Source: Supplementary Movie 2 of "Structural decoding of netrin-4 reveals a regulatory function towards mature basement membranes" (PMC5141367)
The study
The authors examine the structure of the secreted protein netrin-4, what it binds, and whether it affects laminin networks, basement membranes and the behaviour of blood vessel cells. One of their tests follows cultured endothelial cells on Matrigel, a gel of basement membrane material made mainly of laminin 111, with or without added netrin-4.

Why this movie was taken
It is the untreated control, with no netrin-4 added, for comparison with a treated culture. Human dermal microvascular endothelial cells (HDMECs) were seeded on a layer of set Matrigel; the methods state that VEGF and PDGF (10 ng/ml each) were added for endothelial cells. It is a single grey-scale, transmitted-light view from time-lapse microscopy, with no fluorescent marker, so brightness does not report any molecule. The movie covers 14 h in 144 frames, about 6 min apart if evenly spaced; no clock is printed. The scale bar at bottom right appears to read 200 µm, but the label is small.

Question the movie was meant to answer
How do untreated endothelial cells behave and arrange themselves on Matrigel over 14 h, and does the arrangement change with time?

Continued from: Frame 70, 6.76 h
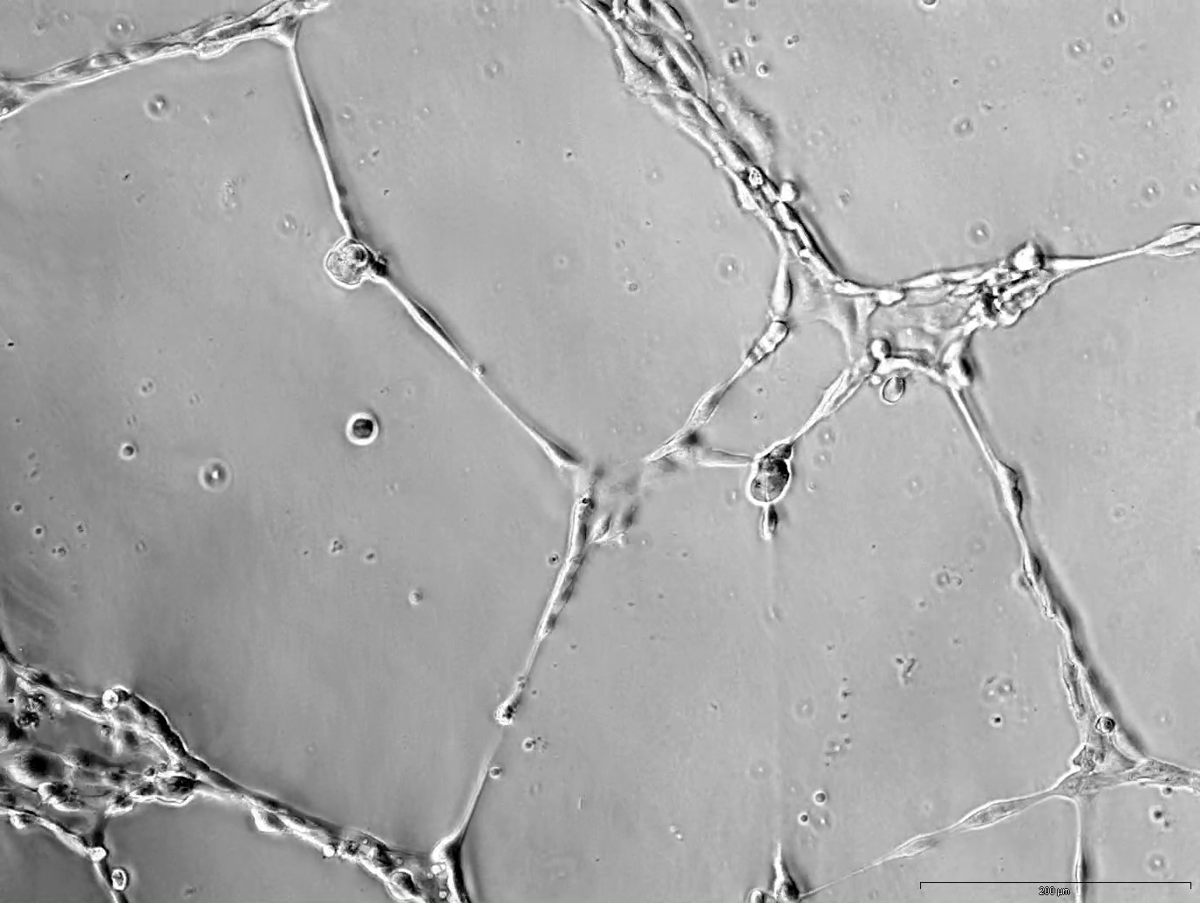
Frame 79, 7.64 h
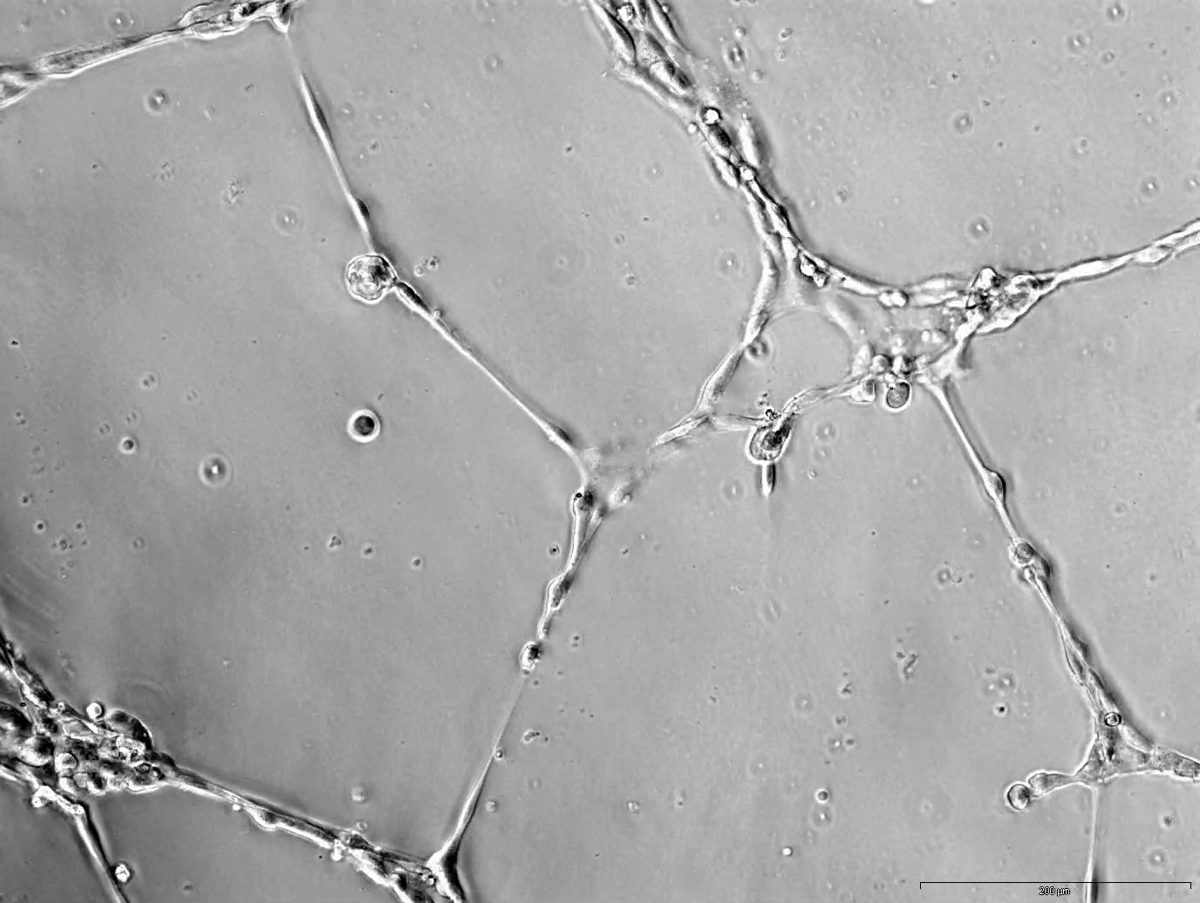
The endothelial cells are giving up a long-contested link and drawing into fewer, thicker nodes. The lower-right strand loses its leftward connection by about 7.05 h, its tip frayed, then draws in by about 55 µm before 7.15 h and ends as a short arm with a balled cell at its tip. Its old left anchor also leaves the view. Retreat before and after that jump is slow, which suggests the last grip on the gel gave way and released stored tension, perhaps helped by active contraction.

At lower left, the cells close most of the small mesh and pack into one mass. Below the central junction, cells bunch into beads and the lowest moves about 40 µm upward, stretching the thread beneath it without breaking it.

The Y-junction knot is pulled about 25–30 µm toward the sheet. Its third arm bunches into a bead at 6.95 h and stretches again by about 7.2 h, another reversible rounding. Small granules appear beside the knot, possibly shed blebs or fragments, so death there remains possible. The sheet's flat remnant forms a rounded margin, as expected under tension. The faint bridge to the central junction persists, so that split remains incomplete.

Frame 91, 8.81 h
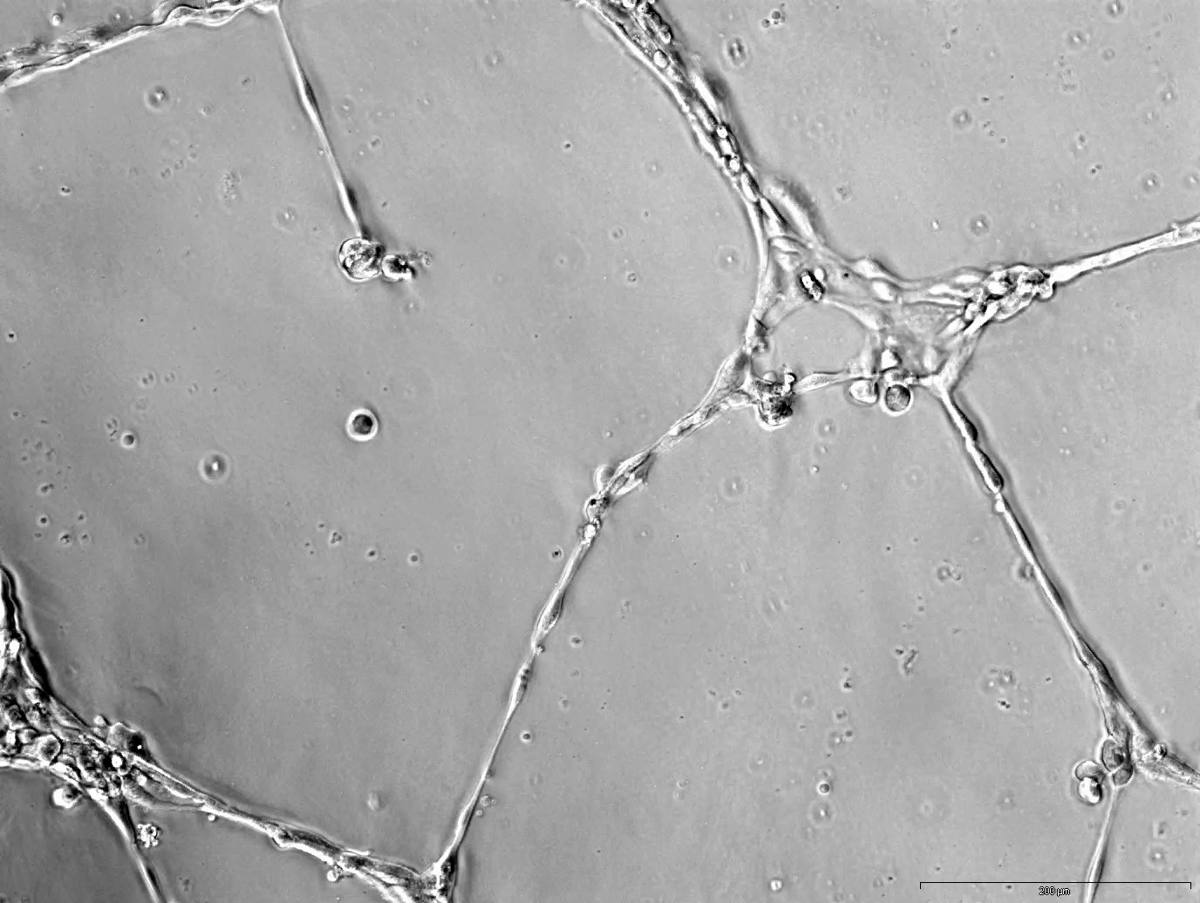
The endothelial cells are reversing an earlier choice: they abandon the diagonal cord and rebuild the central junction around the sheet-side arm. The diagonal cord thins by about 7.9–8.0 h and has parted by 8.22 h. Its lower stub draws into the central junction and rounds up, then is partly absorbed; its upper end shortens into a beaded lump beside the knot, leaving a gap of roughly 200 µm. The faint bridge meanwhile fills with elongated cells and becomes a continuous cord, so the through-line I called committed was not, and the junction did not split.

The bridge is already thickening at 7.93 h, and by then the beaded cells below the central junction have stretched back out along their thread. Both changes come before the break, so loss of the diagonal pull did not start them; the load may instead have been shifting to the sheet-to-lower-cord line while the diagonal cord weakened. The beads' stretching again makes their bunching reversible.

The Y-junction knot absorbs its stub and rises about 20 µm into the mesh rim. At lower right, the short arm is pulled in, leaving rounded cells against the cluster. The sheet's flat film persists.

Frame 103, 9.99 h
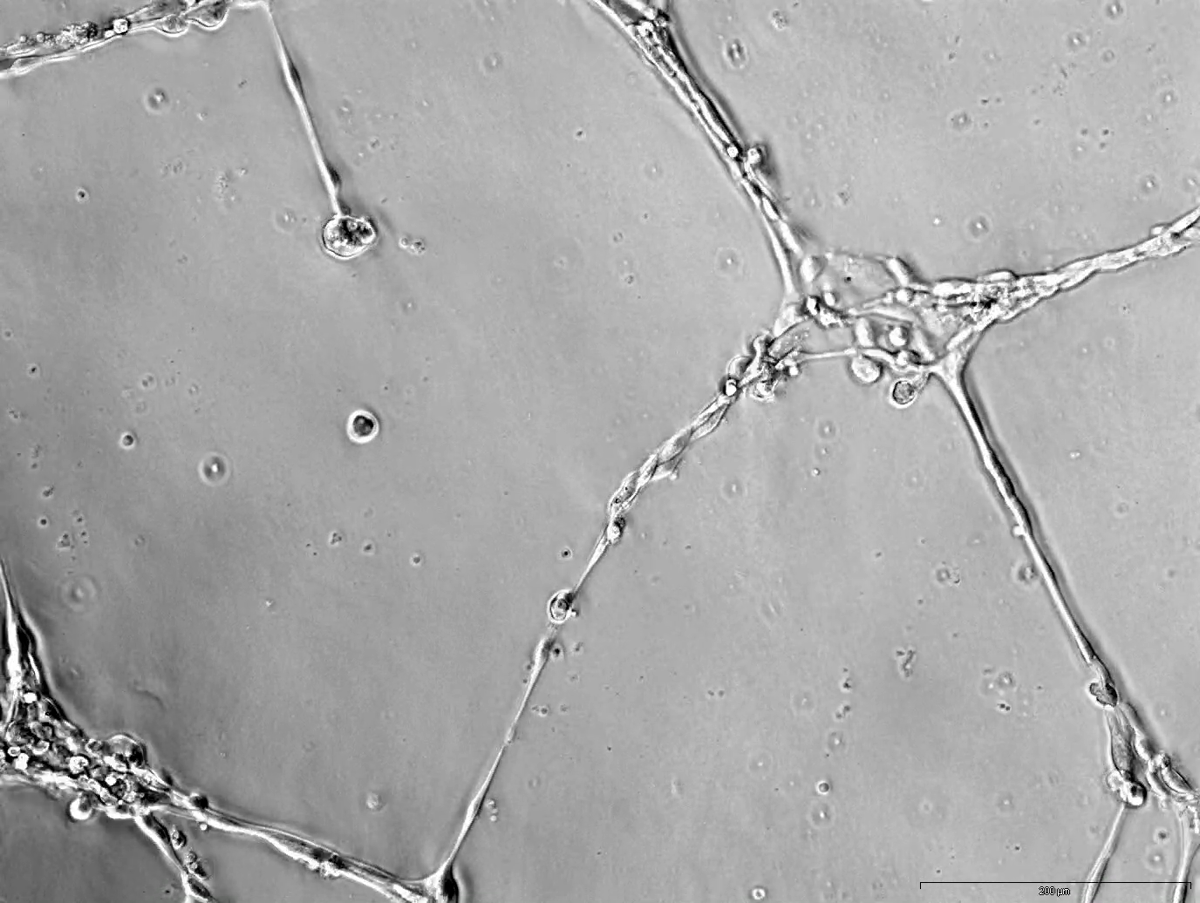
The endothelial cells are now compacting an existing framework more than changing its links. The small mesh between the sheet and the Y-junction knot flattens gradually from 8.81 h as the knot rises into the lower end of the upper bundle, and the central junction's cells shift about 15–20 µm toward it. Actomyosin contraction around the mesh rim, strongest on the sheet side, would explain this. The upper bundle narrows and straightens too, while some flat film persists.

The thickening of the cord below the central junction did not last. One spindle balls up by 9.4 h and stays round, leaving a thinner span beneath it; contraction, early mitosis or damage could explain that, and no division is visible.

The diagonal cord's remnant retracts only about 20 µm, and its end cells pack into one lump, leaving granules behind, probably shed fragments. At lower right, the outlying round cells are drawn into the cluster. The lower-left mass becomes more beaded, so some cells there may be losing adhesion or dying.

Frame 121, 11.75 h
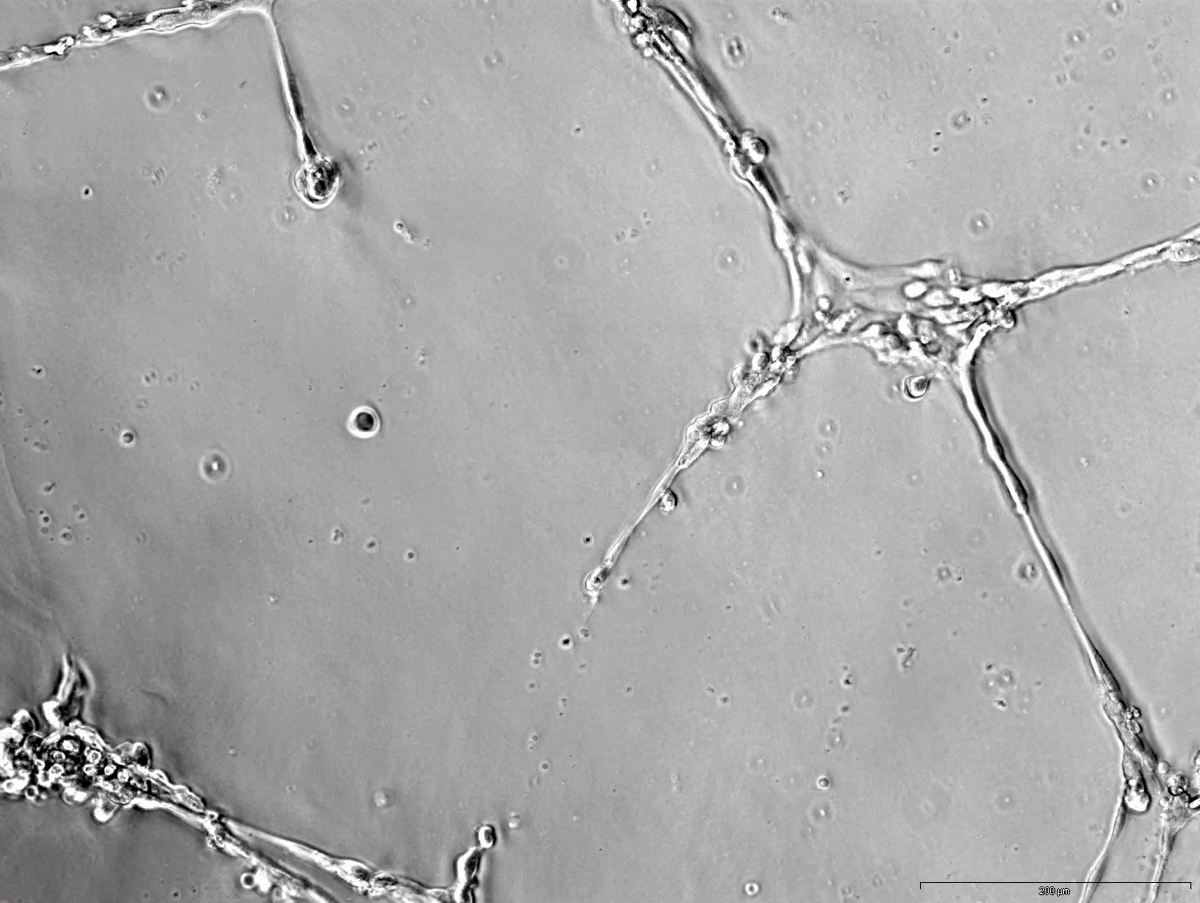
The endothelial cells are now losing main spans under tension. The balled-up spindle below the central junction lengthens again by about 10.6 h and no division is seen, so its rounding was probably temporary contraction. Cells then draw toward both ends of that cord, leaving a thread that parts between 11.55 and 11.65 h. Both ends jump back about 30 µm at once, and by 11.75 h the gap is roughly 200 µm, with granules along the old track. Both stubs end in a rounded cell, but the upper one stays straight with a fine thread at its tip, probably still gripping the gel.

The upward cord from the lower-left mass, thinned to a thread, breaks in the same 6-minute interval, its stub buckling. The two cords share the bottom cord, so one break may have shifted load onto the other, though coincidence is possible. Before this, the cord running down from the lower-left mass swings in and zips alongside the bottom cord, doubling it. The mass becomes more compact and beaded; death there remains possible.

The diagonal cord's remnant shortens by about 45 µm. Around the small mesh, cells crowd inward and take in a bordering round cell, making this junction the sturdiest anchor.

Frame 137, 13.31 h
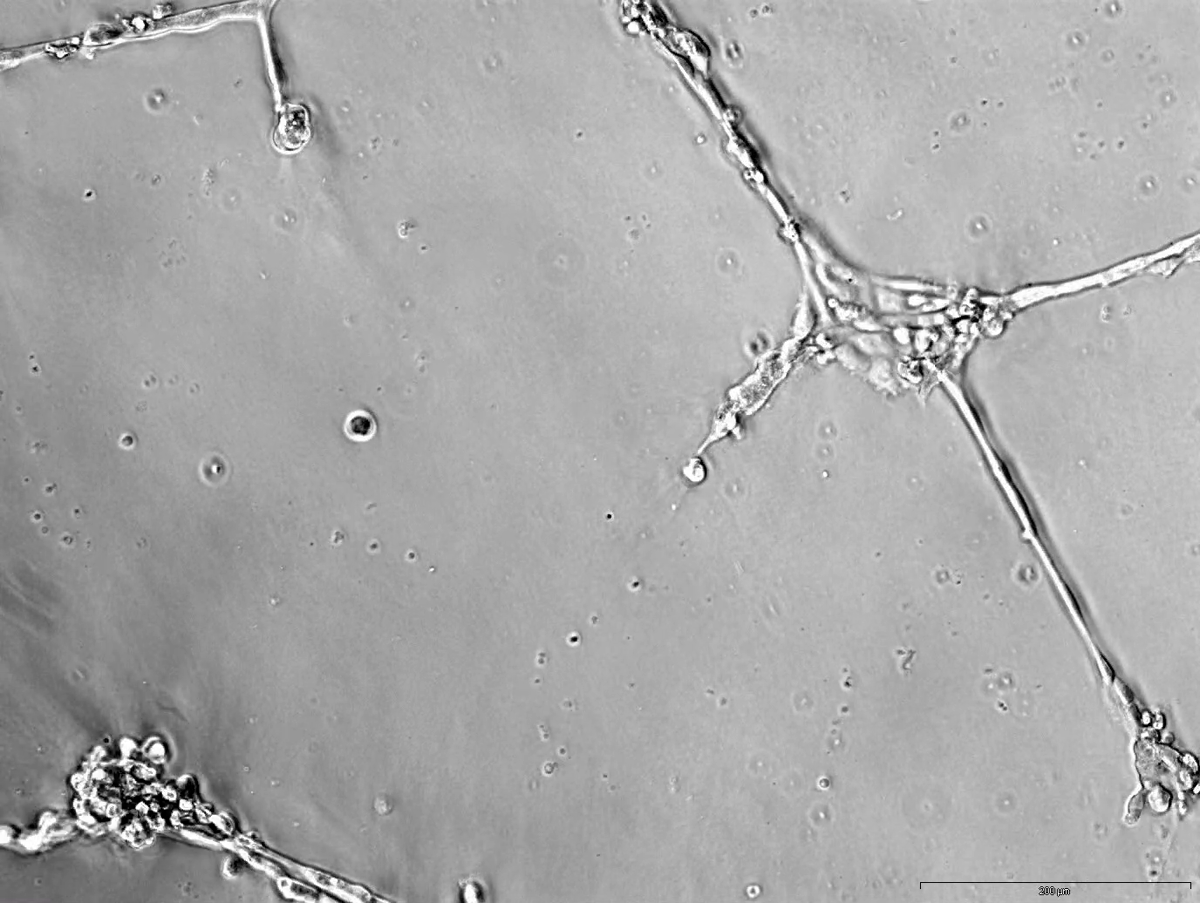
The endothelial cells are now collapsing cut arms and weakly held outer supports into nodes, so the network has fewer, straighter spans. The upper stub left by the broken central cord shortens by about 110 µm, fastest at first and then slower, leaving granules along its track. Its rounded tip cell trails a fine thread, which suggests that contraction peels it progressively from the gel. The diagonal remnant shortens by about 40 µm.

At the right-hand cluster, the other leg fades to a trace first, while the left leg survives to 12.73 h, then snaps back within one frame interval, by 12.83 h. Their cells round up against the cluster, yet the cord above stays taut, so the cluster probably has another anchor.

The lower-left mass absorbs its buckled stub and shifts roughly 45 µm along the bottom cord. Gel streaks radiating from it fit matrix strain, although its many rounded cells could also be losing adhesion or dying. The central mesh fills with cells and strands over a film, further supporting it as the sturdiest anchor.

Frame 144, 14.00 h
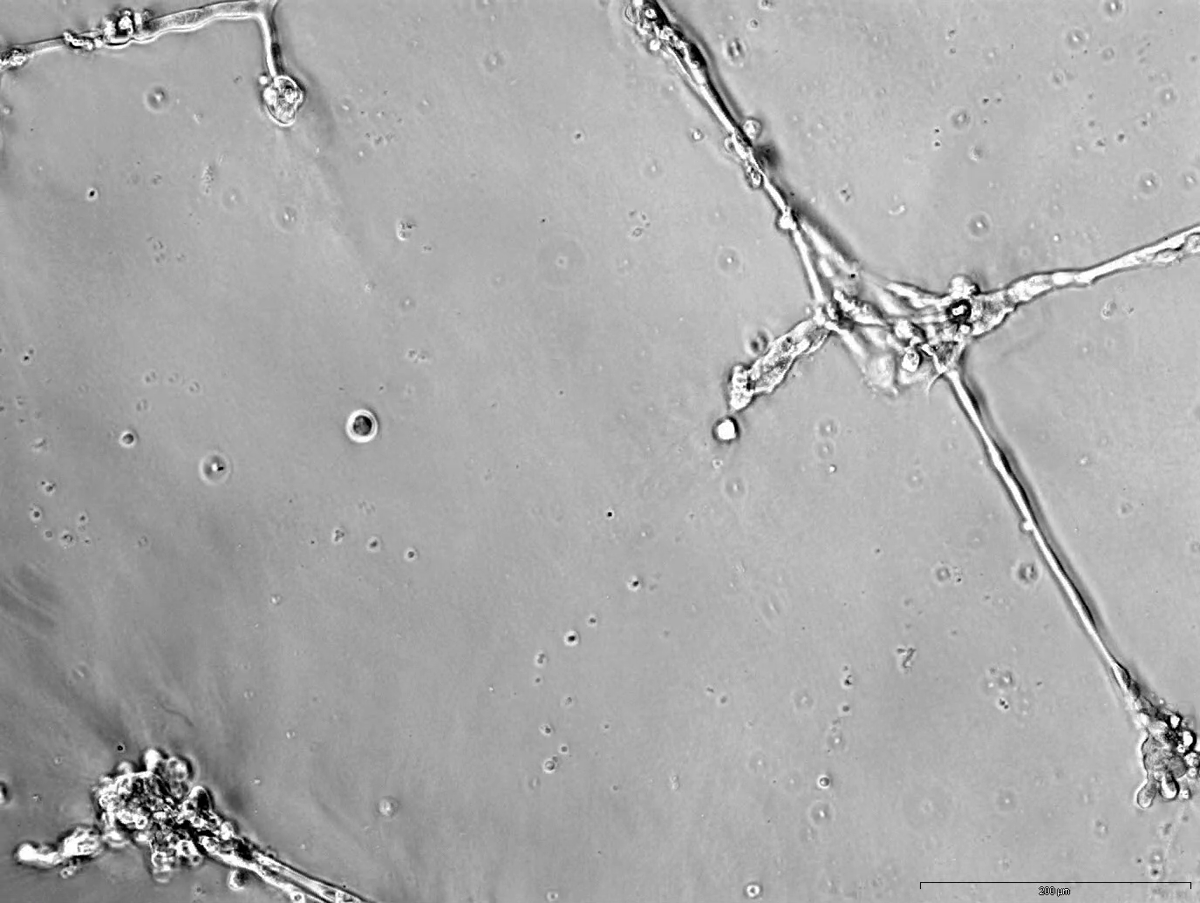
The endothelial cells end the movie still contracting, drawing free arms into nodes and keeping only a few taut spans. The central stub shortens gradually by about 40 µm and its tip cell stays rounded, while the diagonal remnant shortens by about 20 µm, so both are probably still being reeled in against residual grip on the gel. The lower-left mass shifts roughly 20 µm along the bottom cord. Its leftward arm, which had run out of view, shows a free end by 14.00 h, so that anchor has probably let go. At the right-hand cluster, outlying cells are drawn in, yet its cord stays straight.

The central mesh keeps its three long spans as its film shrinks and more cells round up; contraction or cell death could explain that rounding.

Over 14 h, these untreated cells built a branched network, remodelled it repeatedly, then coarsened it into thick nodes with few links. Continued traction with failing adhesion probably drove the late losses, although declining survival may have contributed.

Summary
Endothelial cells gripping a laminin-rich gel probably pull on it and on each other with actomyosin, and the balance of traction, cell-cell contact and gel adhesion sets which cords survive. In other work, endothelial cells visibly deform and recruit Matrigel as their networks form (PMC6327038). At 0.00 h the cells are mostly rounded, in short rows and clumps. By 0.3–0.9 h they stretch into spindles, draw rows into cords and form branch points. By about 3 h they have built a network of multicellular cords around cell-free meshes, with one broad sheet. From 3 to 7 h cells trade links: some bridges snap, others are repaired, and the sheet narrows into aligned bundles. Cell bodies move toward junctions, leaving thin threads across the spans. From about 7.6 h losses outweigh repairs. The diagonal cord parts by 8.2 h. The central lower cord and a lower-left cord both break between 11.55 and 11.65 h, and their stubs are then slowly reeled in. By 14 h thick, beaded nodes remain, with few taut spans. Falling adhesion or cell death may have contributed to this late collapse; umbilical vein endothelial networks on Matrigel are also reported to become unstable, after 24 h (PMC9600603).

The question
Untreated endothelial cells assemble into a branched network within about 3 h, then remodel and coarsen it, so the arrangement clearly changes with time. The frames at 0.00 and 3.03 h show assembly; 5.48 and 7.64 h show thinner spans and fewer closed meshes; 14.00 h shows most of the area cleared, with one central node holding three long spans. The movie answers the descriptive question clearly for this field. It answers only partly why the network declines, because force, junctions, adhesion and survival are unlabelled. It cannot show whether cords have lumens, whether other fields match, or what netrin-4 does. In the companion netrin-4-treated movie, short cords form by about 0.9 h but most have pulled into separate clumps by about 2.5 h; replicates are needed to attribute that difference to netrin-4.

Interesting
1. Spans fail differently. A vertical cord cleared at least 110 µm between 5.78 and 5.87 h, whereas the central stub jumped back about 30 µm at its break and then took about 1.6 h to shorten by 110 µm more. Local gel adhesion may set recoil speed (moderately confident). Laser cutting with beads in the gel, with and without blebbistatin or blocking antibodies to laminin-binding integrins, would test this.

2. Rounding is often reversible. A spindle below the central junction balled up by 9.4 h and lengthened by 10.6 h without visible division. Temporary contraction is likely there; the late nodes could instead contain dying cells (cell fate there uncertain). Labelling nuclei, myosin activity and caspase activity would separate these.

3. Cells appear to aim across gaps. Two sides separated by about 160 µm extended toward each other and met near 1.5 h. Strained gel or a diffusible attractant could guide them, but chance contact remains possible (low confidence in mechanism). Tracking many gaps, mapping gel strain, and comparing flow or VEGF-receptor inhibition with reduced contractility would help.

